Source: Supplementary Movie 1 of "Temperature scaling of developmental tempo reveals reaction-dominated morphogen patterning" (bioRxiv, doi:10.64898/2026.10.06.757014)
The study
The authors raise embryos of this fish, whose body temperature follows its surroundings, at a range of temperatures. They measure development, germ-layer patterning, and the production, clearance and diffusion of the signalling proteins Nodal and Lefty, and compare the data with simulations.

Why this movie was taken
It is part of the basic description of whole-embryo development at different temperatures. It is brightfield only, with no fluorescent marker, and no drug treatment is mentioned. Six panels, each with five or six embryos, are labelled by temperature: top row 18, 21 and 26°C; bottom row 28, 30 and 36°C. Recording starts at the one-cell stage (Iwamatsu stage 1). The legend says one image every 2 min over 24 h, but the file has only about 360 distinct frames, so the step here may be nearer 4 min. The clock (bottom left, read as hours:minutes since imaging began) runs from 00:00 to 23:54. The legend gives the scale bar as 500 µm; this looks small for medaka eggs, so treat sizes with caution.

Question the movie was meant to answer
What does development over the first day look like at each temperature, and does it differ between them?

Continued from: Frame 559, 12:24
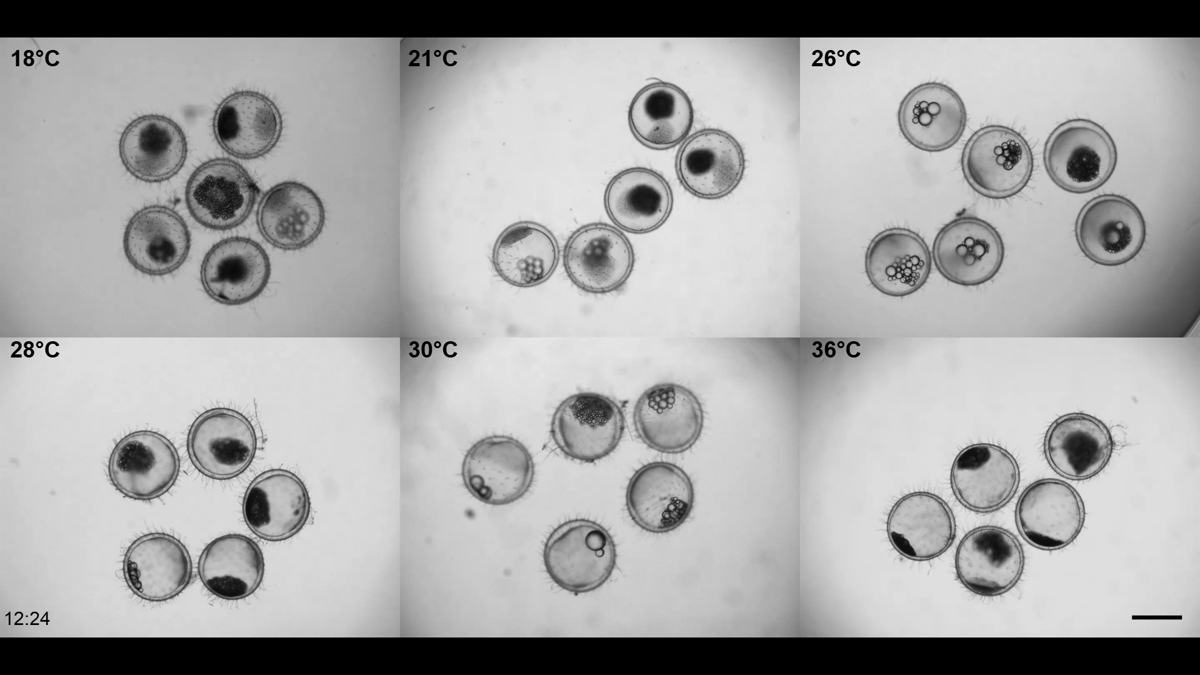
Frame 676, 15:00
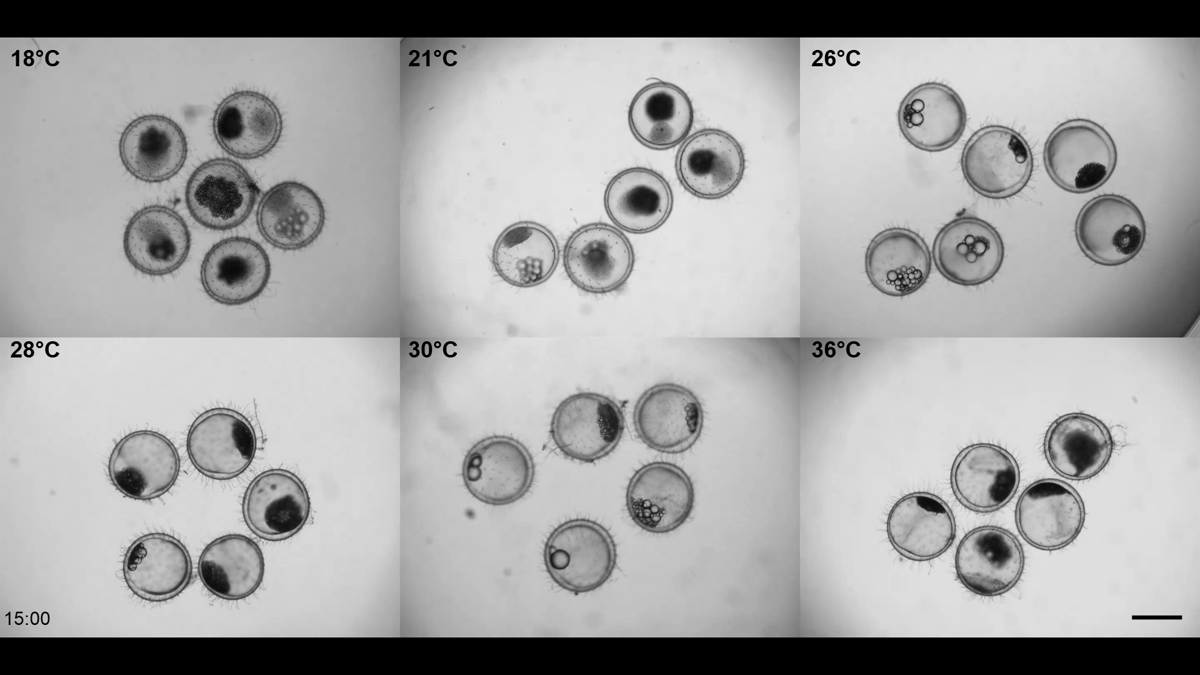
The warm embryos have moved into sustained turning, and the clearest proof is in the right-hand 28°C egg: its small satellite droplets stay opposite the main oil mass through repeated swings, so the yolk turns as one body inside the chorion. All the 28°C and 30°C eggs reorient, reversing at times. Rhythmic contractions of the blastoderm's surface layers remain the probable motor, though shifting weight may contribute.

Three 36°C embryos turn, two of them strongly after about 13:20, and the first body axes of the movie appear in them. By 14:35–15:00 the leftmost and right-hand embryos each carry a faint straight bar running from the oil pole, moving with the oil, as expected when mesoderm and neural precursors converge on the dorsal midline. The upper-middle embryo has a curved, uneven band instead. The other two do not turn: in the lowest, the compact cap loosens into a patchy sheet after about 13:30, and in the upper-right dark lumps lie around the oil. Heat therefore lets some embryos run ahead while others fail to organise.

At 26°C, caps thin further, and most eggs begin turning at about 14:00–14:50. The 18 and 21°C eggs keep compact caps and do not turn, suggesting pre-epiboly stages, but the lowest 18°C egg absorbs its stray oil by about 13:40.

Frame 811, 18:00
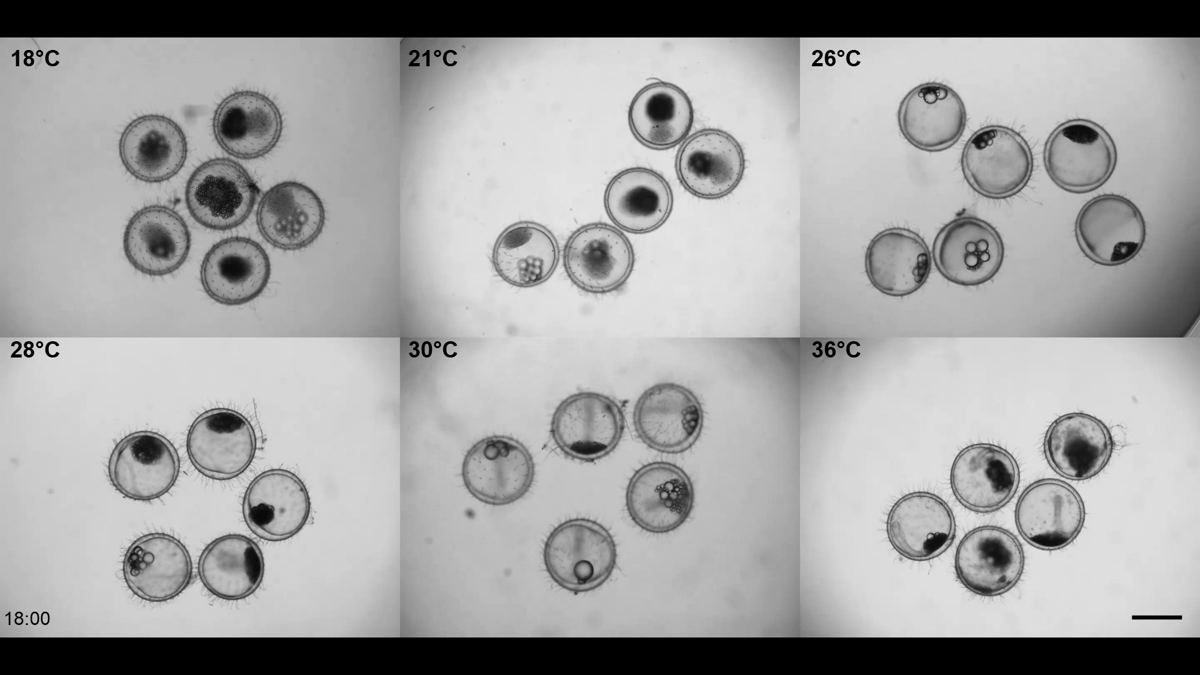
Axis building now extends to 30°C, while the 36°C embryos lead. At 36°C the leftmost embryo's bar sharpens into paired edges by about 15:30–16:20, widening at the end far from the oil, probably the head region of a neural keel; by 17:30–17:56 it has rolled to show a curved body along the yolk's margin. The right-hand 36°C embryo carries a firm straight bar that turns with its oil, and the upper-middle one a bent, broad band. The other two show no axis and do not turn.

At 30°C a bar runs from the oil pole in the upper-middle egg, faint from about 15:10 and clear by 15:45, roughly an hour after those at 36°C. It holds still after 16:36 as turning slows, and a fainter one appears above the lowest egg's large drop. In fish, converging mesoderm and neural precursors narrow and lengthen the dorsal midline, with Nodal and Lefty helping to set the mesendoderm; cell movements are unresolved here.

At 28°C, a shaded patch opposite one egg's oil may be thickened embryonic tissue, while the right-hand egg's broad oil mass compacts between 15:30 and 16:58. Most 26°C eggs now turn repeatedly, later than those at 28 and 30°C. The 18 and 21°C embryos stay still with compact caps, although one 18°C mass resolves into larger drops.

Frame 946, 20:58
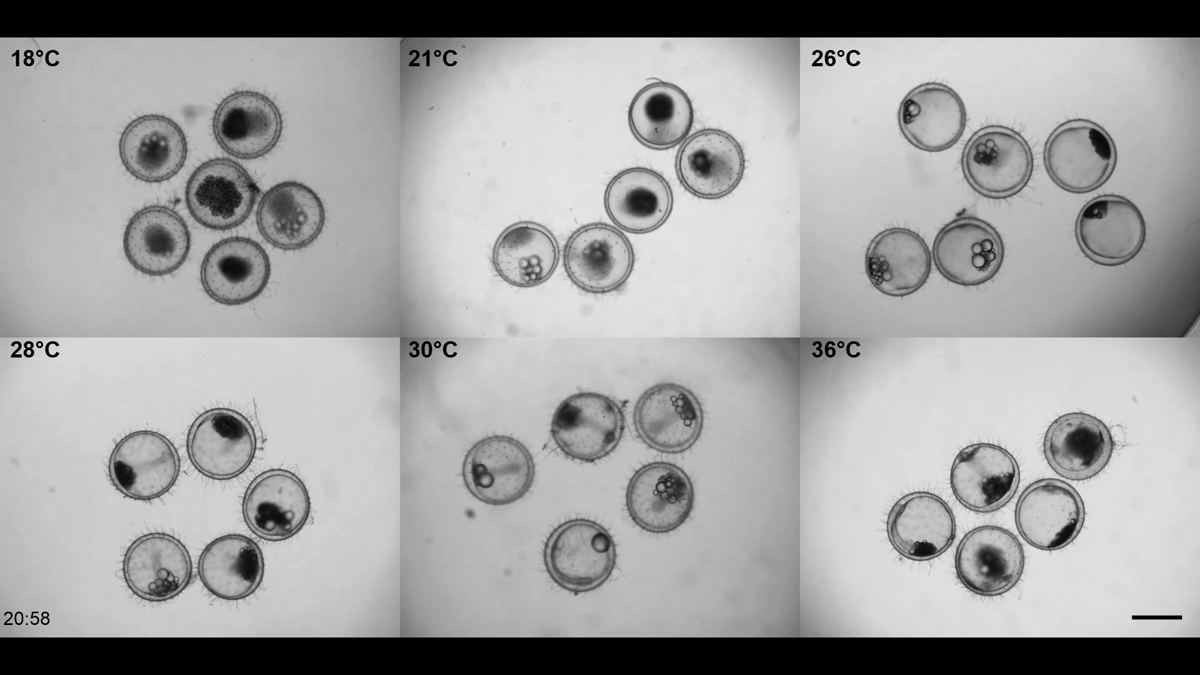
Axis building has spread to 28°C, about three hours after it was clear at 30°C. The leftmost egg there gains a straight bar from its oil across the yolk, distinct from about 19:00, and the lower-left egg's diagonal bar firms up and swings with its oil, so both are embryonic bodies. Convergence and extension probably narrow and lengthen them as epiboly nears completion. The right-hand egg's dense oil resolves into larger drops as it turns, consistent with late fusion.

At 30°C, the lowest embryo's bar rolls toward the yolk's edge, leaving a curved body in profile by 20:28. At 36°C the right-hand bar widens at its far end, probably the head, and rolls into profile by 20:51, while the leftmost embryo curves along the margin. The upper-right 36°C egg collapses: at about 20:11 its yolk shifts suddenly, and it then lies shrunken inside the chorion with cloudy fluid around it, probably because the yolk membrane has failed.

One 26°C egg's oil circles steadily in one direction, nearly a full turn, but a sibling goes round the other way before reversing, so the waves share no fixed bias.

At 21°C, the lower-left egg's cap broadens and pales from about 19:50, probably starting epiboly roughly nine hours after 26°C, and two other caps fade. Embryos at 18°C stay largely compact and still.

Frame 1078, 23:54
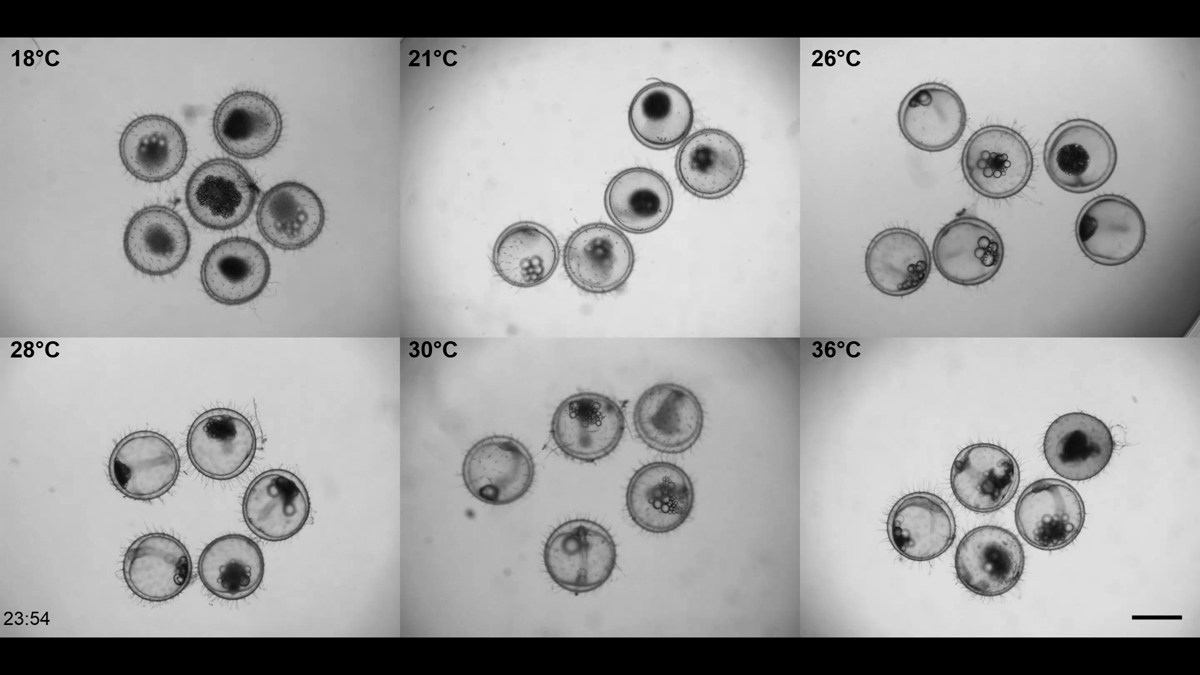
Axis building now reaches 26°C, where the lower-right embryo shows a straight bar from its oil across the yolk by 23:54, faint at 22:56 and about four hours after the first clear bar at 28°C. That fits normal medaka timing, roughly late gastrula to early neurula. At 28°C bars also appear in the lower-middle and right-hand embryos by about 22:30–23:00, and the leftmost keeps its axis in almost the same orientation.

At 30°C the lowest embryo's body rolls back into view as a narrow, sharply edged rod, probably the neural keel and underlying midline tissue. A small clear vesicle sits at one end; it may be Kupffer's vesicle, the fluid-filled left-right organiser of fish (PMC4980428), although an oil drop is not excluded.

Outcomes at 36°C diverge. The leftmost and right-hand embryos keep distinct bodies. The upper-middle one is short, ends in a dark knot at the margin and has ragged oil, so it is probably malformed. The lowest has only scattered clumps around its oil. The upper-right egg's yolk shrinks to little more than its oil as the fluid around it keeps darkening, consistent with death after yolk leakage.

At 21°C the lower-left cap thins into a crescent and another fades from view, while the 18°C embryos stay still, probably before epiboly: cold delays development, whereas 36°C makes it unreliable.

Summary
Each medaka egg first separates its contents: oil moves toward the vegetal pole while cytoplasm collects at the animal pole. The blastodisc then cleaves, spreads over the yolk and builds a body axis. Oil gathered within about 2 h in most 36°C eggs; the central 18°C egg packed its oil only by about 10:24. Cleavage is visible where discs lie face-on: a fine cell mesh formed by about 01:50 at 36°C and 04:00 at 26°C, while cells were still outlined after 07:00 at 21 and 18°C. Caps began to pale and spread, probably starting epiboly, at about 06:10 in one 36°C egg, 07:30 at 30°C, by 09:30 at 28°C, 10:00–12:00 at 26°C and near 20:00 at 21°C. Turning within the chorion began at about 09:15–10:35 in three 36°C eggs, 09:30–11:00 at 30°C, 11:05–12:35 at 28°C and 14:00–15:30 at 26°C, but not at 18 or 21°C. Axes became visible at about 14:35–15:00 at 36°C, 15:45 at 30°C, 19:00 at 28°C and by 23:54 at 26°C; none appeared at 18 or 21°C. Two 36°C embryos never turned steadily or formed an axis, and one of them collapsed at about 20:11.

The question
The movie answers this well for order and tempo. Development differs clearly with temperature: warmer embryos reach the same visible landmarks in the same order, but sooner. The mesh of dividing cells in the first 7 h, the onset of turning and the time of the first axis show this best. At 36°C the fastest embryos keep a lead, about an hour over 30°C for the first axis, but the gain is small and uneven: two of five keep clear bodies, one is short and probably malformed, and two fail to organise. The limits are few eggs, variable orientation and starting oil patterns, and unknown minutes since fertilisation. Mesh fineness is not a cell count, and rolling can mimic thinning of a cap, so exact stages, cycle times and survival cannot be measured. Nodal and Lefty are not visible.

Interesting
First, oil gathering and fusion are separable. Two 30°C clusters stayed almost unfused for hours, while a neighbour reduced its oil to one dominant drop by 02:00. Droplet coats or maternal lipid may set fusion. I am confident of the difference, not its cause. Splitting one clutch across temperatures, then comparing droplet proteins and lipids, would test it.

Second, whole yolks turn within the chorion, starting soon after the caps thin and in the order of temperature. Two 26°C eggs circled in opposite directions, so the direction is not fixed. Turning is well supported; contraction waves as motor are only probable. Calcium imaging, combined with myosin inhibition or gap-junction block, would test this.

Third, 36°C siblings diverged early: by about 10:00 two caps had failed to spread while their siblings began to turn, hours before one egg collapsed. Maternal quality or heat-shock capacity may decide who copes. The unevenness is clear, but five eggs cannot establish a thermal limit. Larger single-clutch cohorts with viability dyes, heat-shock reporters and return to 28°C would help.

